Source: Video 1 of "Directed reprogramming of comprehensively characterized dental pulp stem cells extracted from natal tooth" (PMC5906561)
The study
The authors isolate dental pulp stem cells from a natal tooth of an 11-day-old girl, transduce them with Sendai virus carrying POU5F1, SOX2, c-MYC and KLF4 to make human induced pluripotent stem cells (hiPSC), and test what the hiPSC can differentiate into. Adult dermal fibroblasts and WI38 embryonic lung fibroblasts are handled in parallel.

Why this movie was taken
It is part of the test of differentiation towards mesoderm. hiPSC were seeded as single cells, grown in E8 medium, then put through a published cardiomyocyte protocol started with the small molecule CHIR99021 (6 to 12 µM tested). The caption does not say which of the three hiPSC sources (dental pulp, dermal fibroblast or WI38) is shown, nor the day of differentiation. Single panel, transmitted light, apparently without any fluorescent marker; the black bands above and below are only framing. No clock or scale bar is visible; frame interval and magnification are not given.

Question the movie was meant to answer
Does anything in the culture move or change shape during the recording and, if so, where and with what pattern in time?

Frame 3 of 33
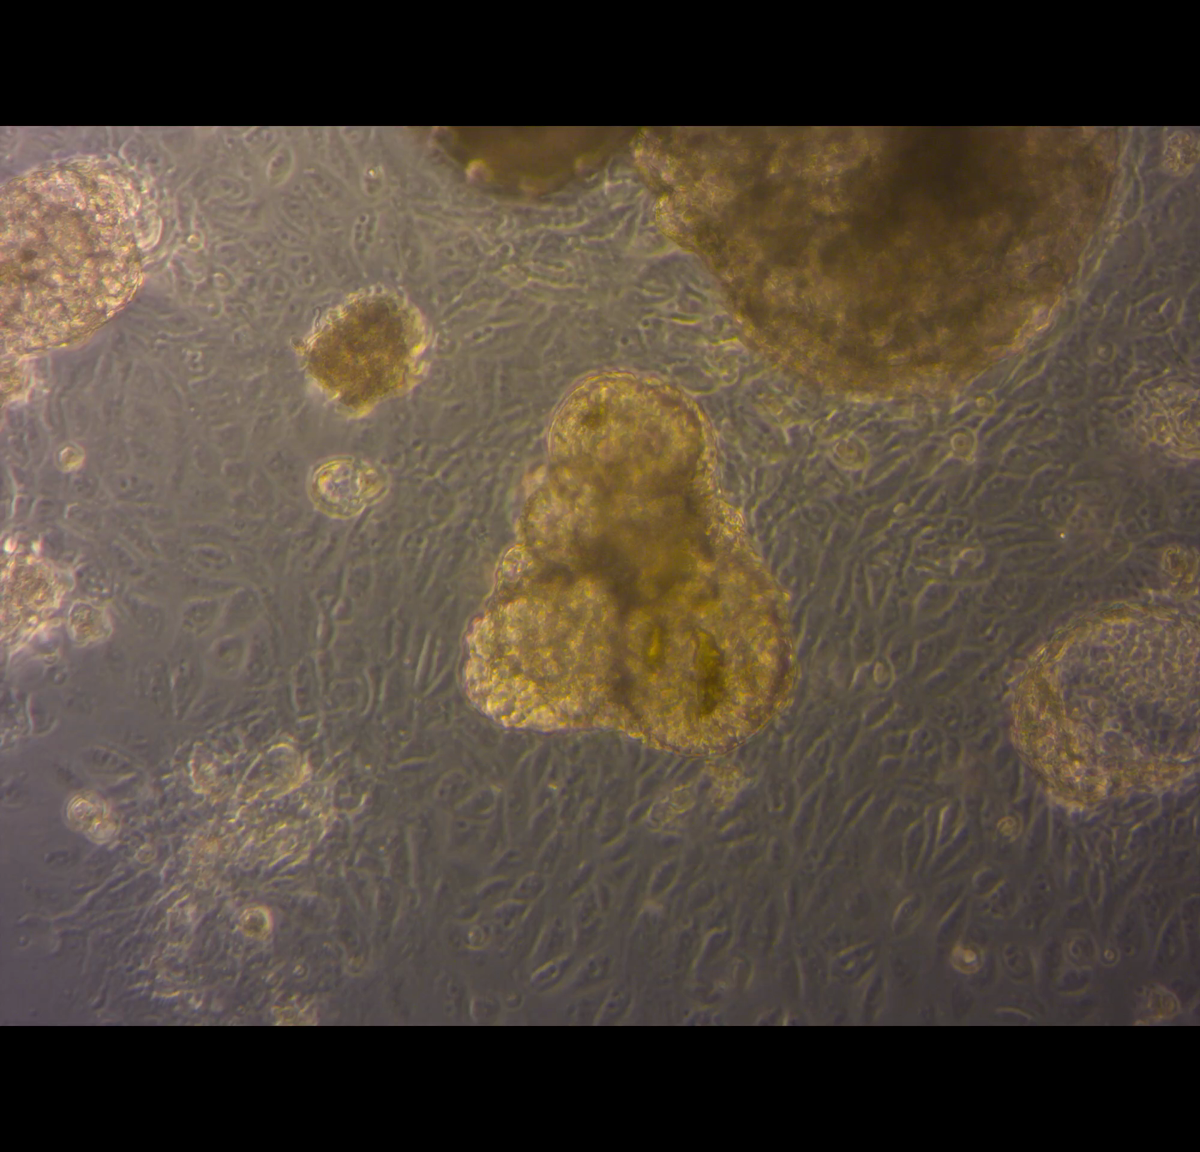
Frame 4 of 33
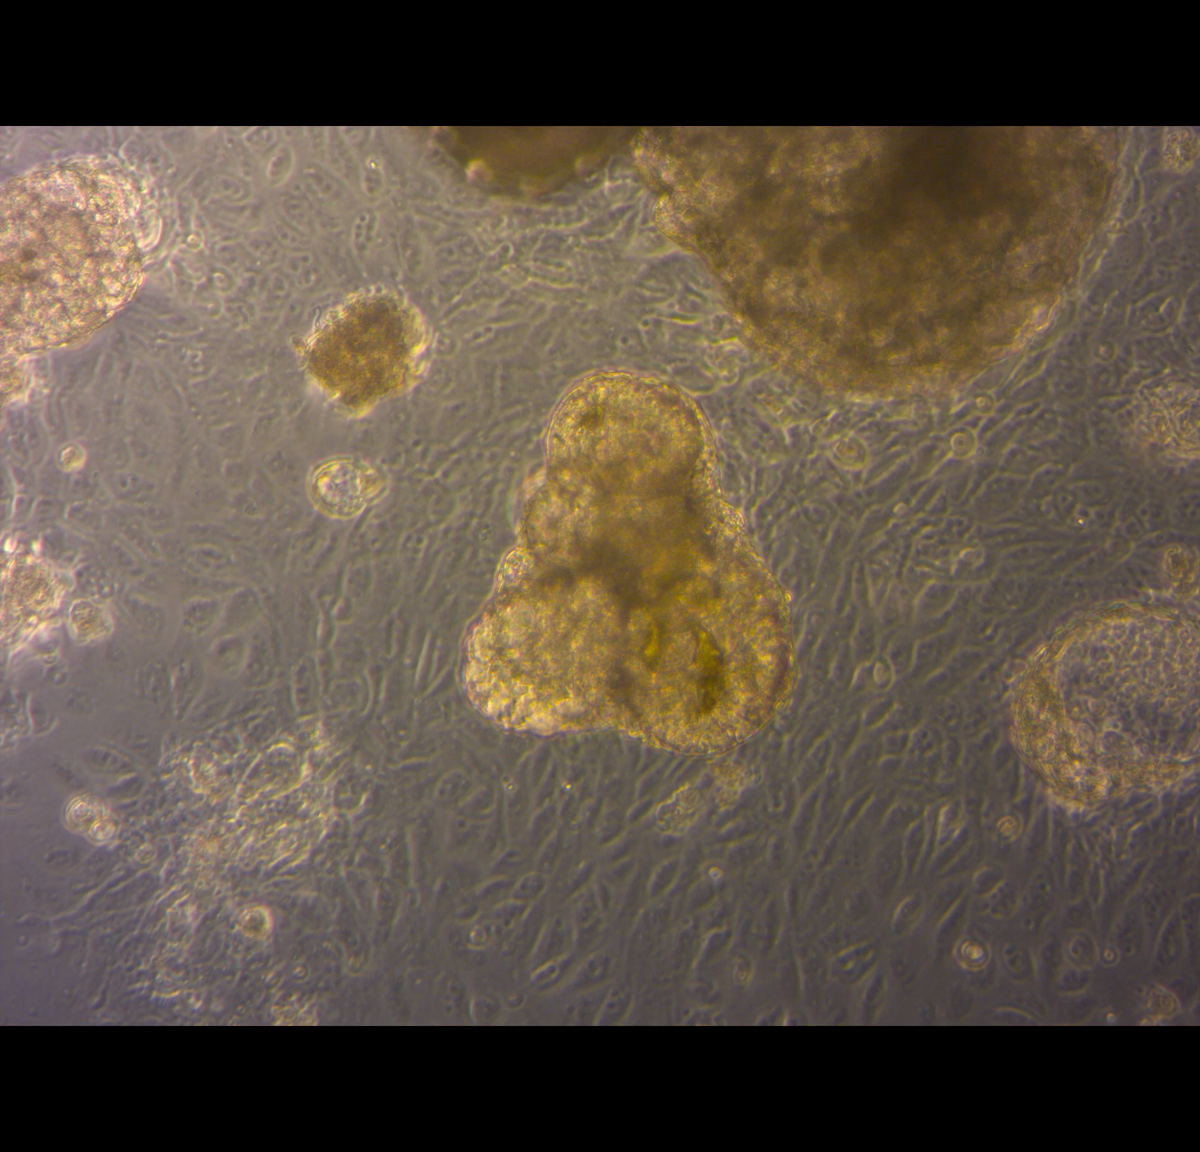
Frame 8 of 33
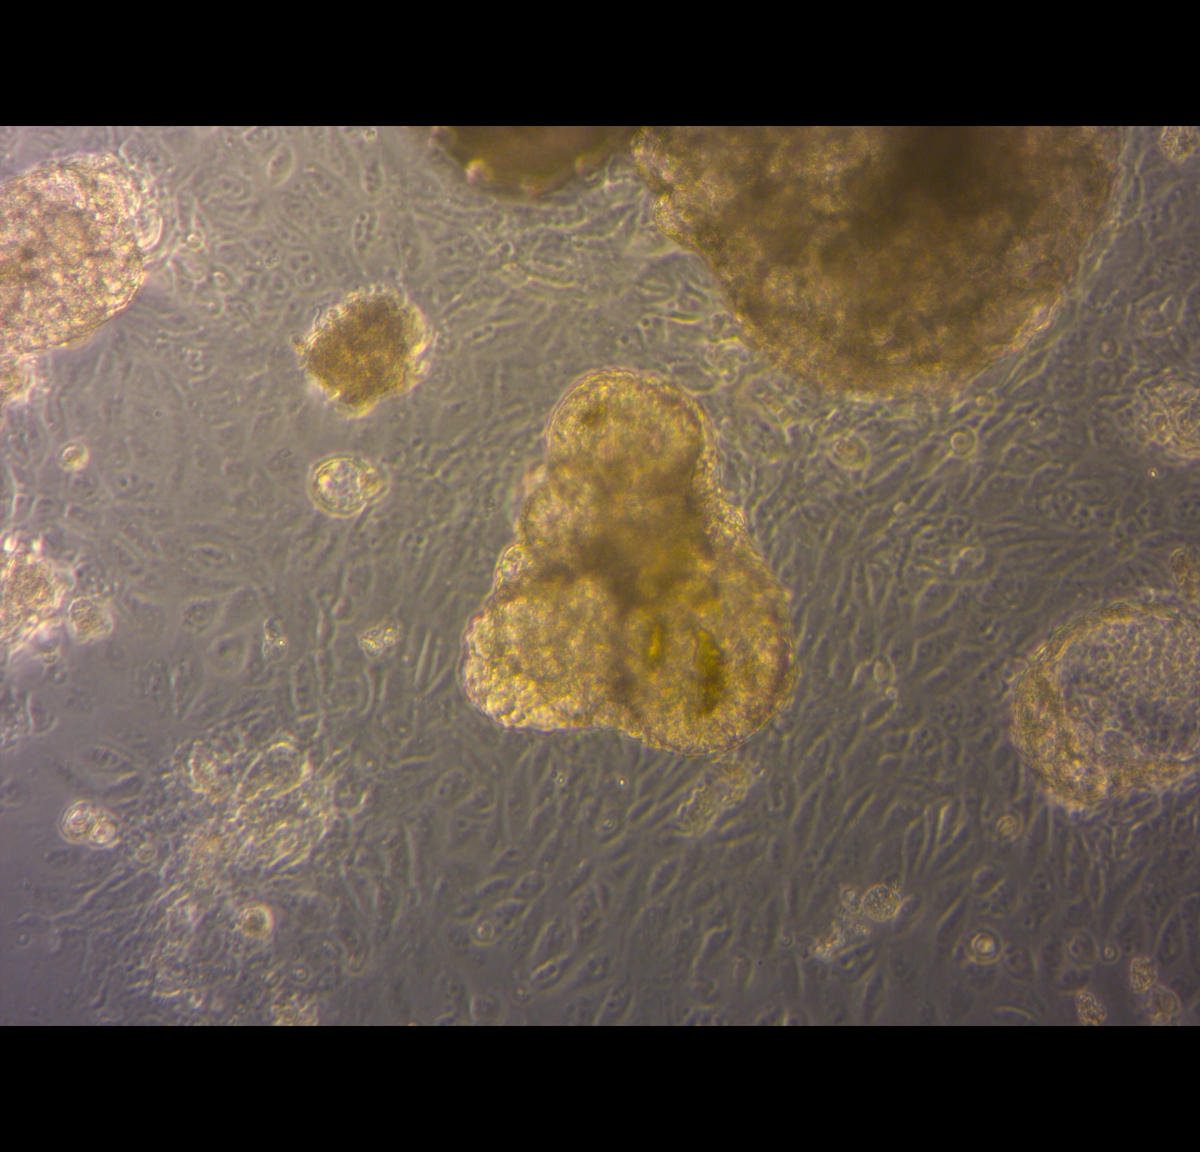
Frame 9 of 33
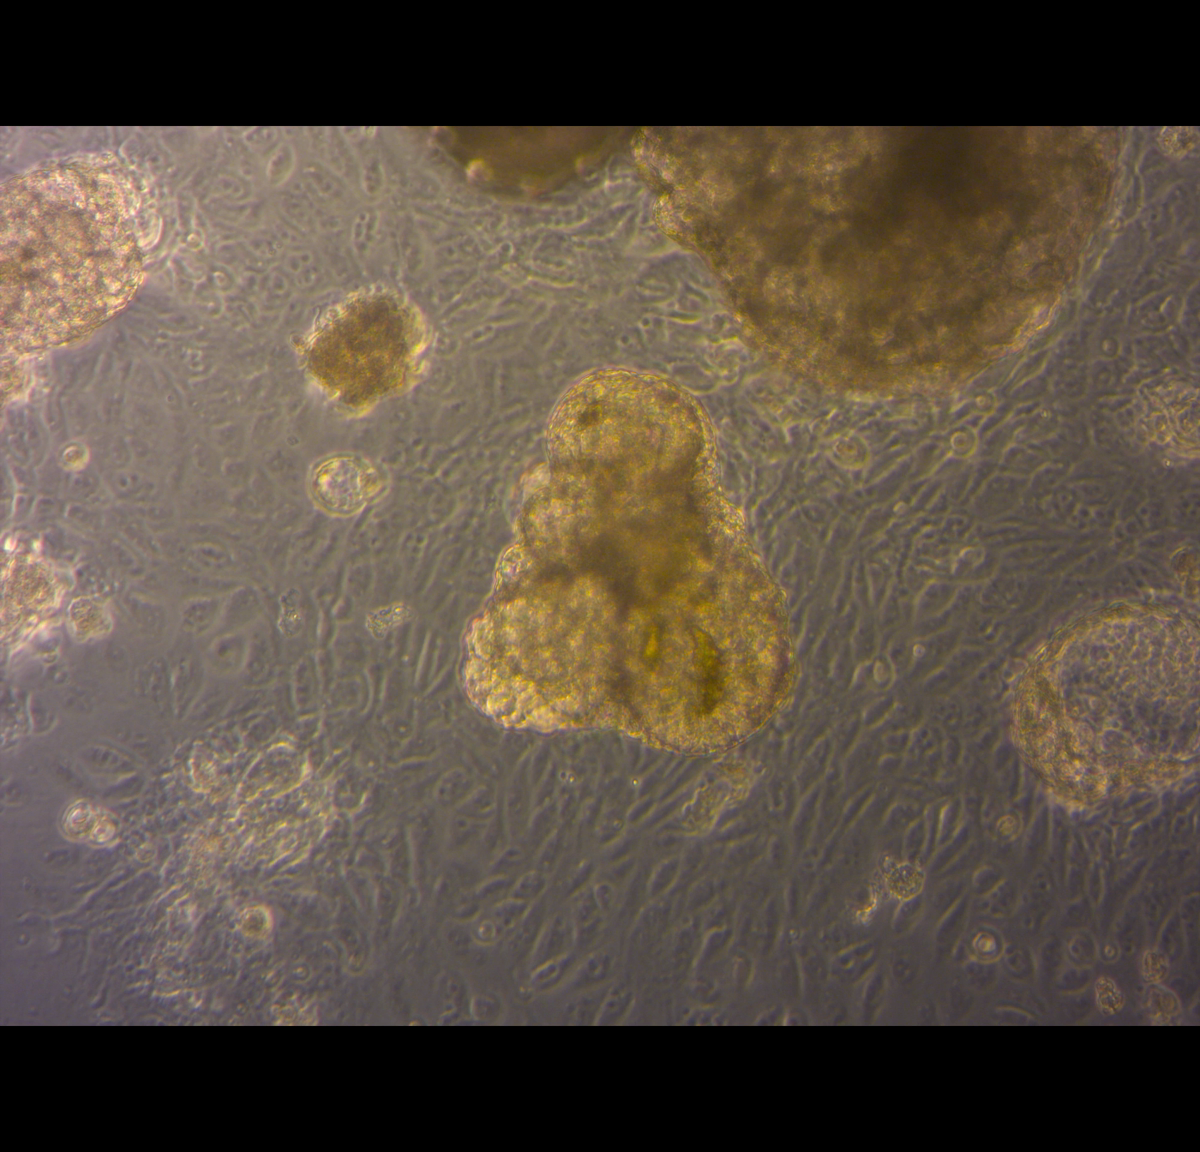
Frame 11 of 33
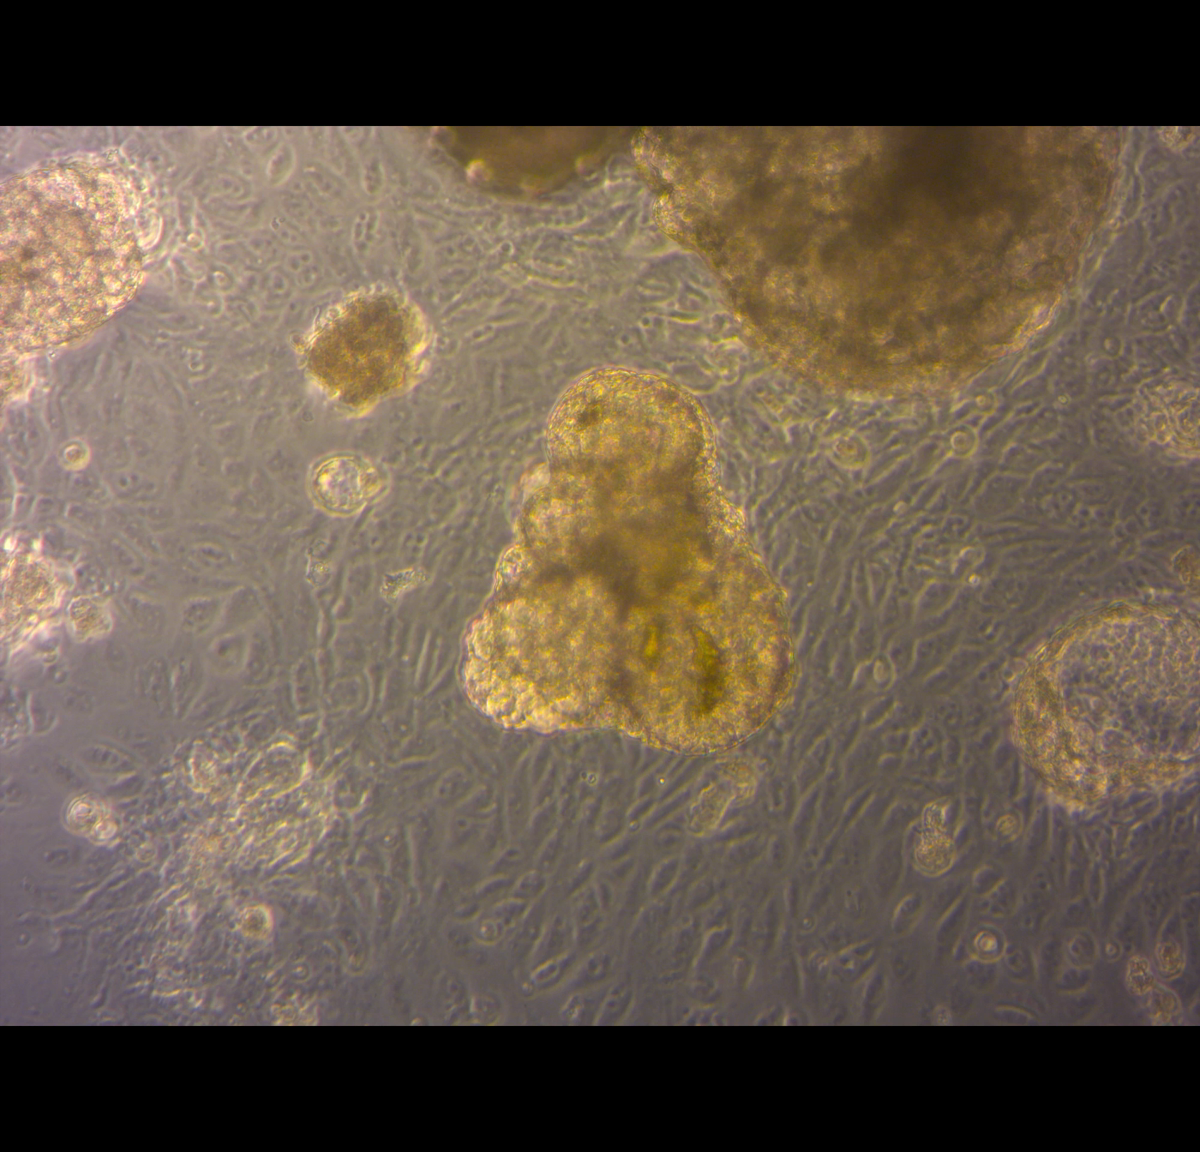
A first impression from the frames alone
The run lengths do not fit a strictly regular beat caught by slow sampling; the rhythm itself is probably irregular or one contraction was sustained. Frames show, as scored in the notes: deformed runs of 1, 7, 2, 1, 1 and 2 frames (the last not closed), separated by resting runs of 2 to 4 frames. Established: if one fixed-period movement with a fixed deformed phase is sampled at equal intervals, and both deformed and resting runs longer than one frame occur, the deformed runs can differ by only one frame, even with aliasing. Seven (or five, counting only the fuller shape in 9-13) beside one breaks that rule. Inference: the earlier explanation that 9-13 were regular beats caught at the same phase becomes unlikely. Variable beat intervals, a burst, a tonic contraction or uneven frame timing remain. Loose cells drift smoothly, which argues against large timing gaps.

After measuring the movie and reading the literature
Uneven beat sampling, probably not a held contraction
In one clump of stem-cell-derived heart cells, a beat shape stays in view for seven frames in a row; the motion suggests separate quick beats photographed at nearly the same moment of the cycle, with beat or camera timing that is not perfectly steady, more than one long contraction, though a held contraction is not ruled out.

What cannot be tested comes first: no frame times exist in the decoded file, so a variable beat and a variable camera cannot be separated, and no frame shows what happened between frames. All statements concern one aggregate in one movie unless said otherwise.

The observation holds. Patch tracking gives pulses of about 2 px over noise near 0.1-0.15 px, while neighbouring aggregates only creep. Deformed runs are 1, 7, 2, 1, 1 and 3 frames, the last open, without recovery between frames 9 and 13.

The negative half of the interpretation holds, but through shape more than run lengths. The run-length test is weak: the best regular on/off model misses 5 of 33 frames, and shuffled frames miss 5-7. Shape decides it. Four nearly identical frames (3, 8, 18, 31) are followed by tail, peak, peak and early relaxation, and no single rate orders the frames smoothly (string 25.3, simulated regular beats 8.5-10). The two companion movies also do not fit a single rate (3 of 3 in all), but neither shows the seven-frame run.

The positive half, a sustained contraction, is less likely. Deformed frames trace a loop. All 5 frames on one limb lose fine detail in the top lobe, more than the 6 slow-limb and 7 peak frames, so it is probably the fast upstroke. Frame 14, ending the long run, lies there, whereas a hold that simply relaxes should leave by the other limb. Shape moves backwards round the loop over 12-14 and forwards over 9-10 and 31-33, as a stroboscope near a whole number of beats would show. Plateau amplitude does not exceed single beats 19 and 24.

Evidence against me: the lower-left lobe shows no such blur, frame 31 blurs only at finer scales, frames 24 and 27 also soften; three of the loop steps within 8-12 are individually unclear; and five peak frames together with a single-frame run occur in at most 9% of wandering-rate simulations. I give repeated beats near one phase 65%, a hold 15%, a burst or random phases 15%.

Drifting debris shows about 5% interval-to-interval residual, which makes a dropped frame unlikely but could matter over several beats per frame.

The paper says only that beating clusters confirm cardiomyocytes; Figs 4 and 7 show no beating. Beat-rate variability in hiPSC clusters is established, mean CV 3%. The practical lesson is that these clips cannot be used to read rate or arrhythmia.

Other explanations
(a) Strictly regular beat at exactly equal frame times: below 3%. Against: 4 recurrent shapes with differing successors and the string test (phase jitter of 0-5% never reached the observed misfit). Weak point: the on/off test cannot exclude it.
(b) Sustained contraction over 9-13: about 15%. For: five frames at similar large deformation, little blur, and long near-locks are rare in simulation (at most 9%). Against: frame 14 on the fast limb, backward order 12-14, amplitude no larger than single beats. Frame 14 could be a fresh upstroke after an unseen relaxation, so it is not excluded.
(c) Short burst or random phase: about 15%. Shuffled chance of the seven-run 0.03 and of the five-run 0.003, with thresholds chosen after seeing the data. At 0.35 px the chance is 0.18, so the run is not remarkable at every threshold.
(d) Uneven frame timing rather than uneven beating: not separable from the main reading and included in it. Fast debris speed residuals have SD 0.055 between intervals and stay within 0.06 over frames 8-13, from only 3-7 tracks per interval. A missing frame is unlikely, but 5% jitter over several beats per frame would suffice.
(e) Smooth rate drift on a regular beat: better than shuffles (19.8, median 22.6, p = 0.009) but far from the 8.5-10 of simulated regular beats; no chirp simulation was run.
(f) Focus, stage or exposure artefact: rejected. Exposure varies, but still areas do not follow the pulses. The one background jump at frames 30-32 is confined to 2 patches.

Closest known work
Nearest, PMC6773847 (opened): beat-rate variability in 19 hiPSC-derived beating clusters on electrode arrays, mean 1.26 Hz (0.78-1.92), mean CV 0.030 without drug. Same: spontaneously beating hiPSC clusters are not clock-like. Differs: electrical, properly sampled, small variation.
PMC8178324 (opened): interbeat intervals and their CV from video of hES (27 clusters) and mouse cells; hES cluster intervals 0.75-3.9 s. Same: variable beating measured by video. Differs: intervals are resolved.
PMC3984432 (opened): image correlation of single hiPSC cardiomyocytes at 30-50 frames per second; same method idea, adequate sampling.
PMC7720908 (search abstract only): temporal aliasing in microscopy; a method. PMC8802108 (search abstract only): drug-induced arrhythmic events; no drug described here.
Left as new: only that these three published clips do not fit one beat rate at equal frame times, and that Video 1's long run is probably a sampling effect. No new biology.

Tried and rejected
Single-rate fit with shuffled and simulated controls (rejects a single rate). Linear chirp (partial). On/off fixed-rate fit (no power). Blur at three scales in three lobes and two still aggregates: clear in the top and middle at the finest scale, absent in the lower-left; at coarser scales a still aggregate also shifts in late frames (31-33), so only the finest scale is used. Directional gradient as a blur sign (confounded by deformation). First debris tracker gave no output, replaced by a check. A check failed on an option, rerun as a check. Axes of a check contain slow creep, so detrended shapes were used from a check. Fits of Videos 2 and 3 use a running-median detrend and two components, cruder than for Video 1.

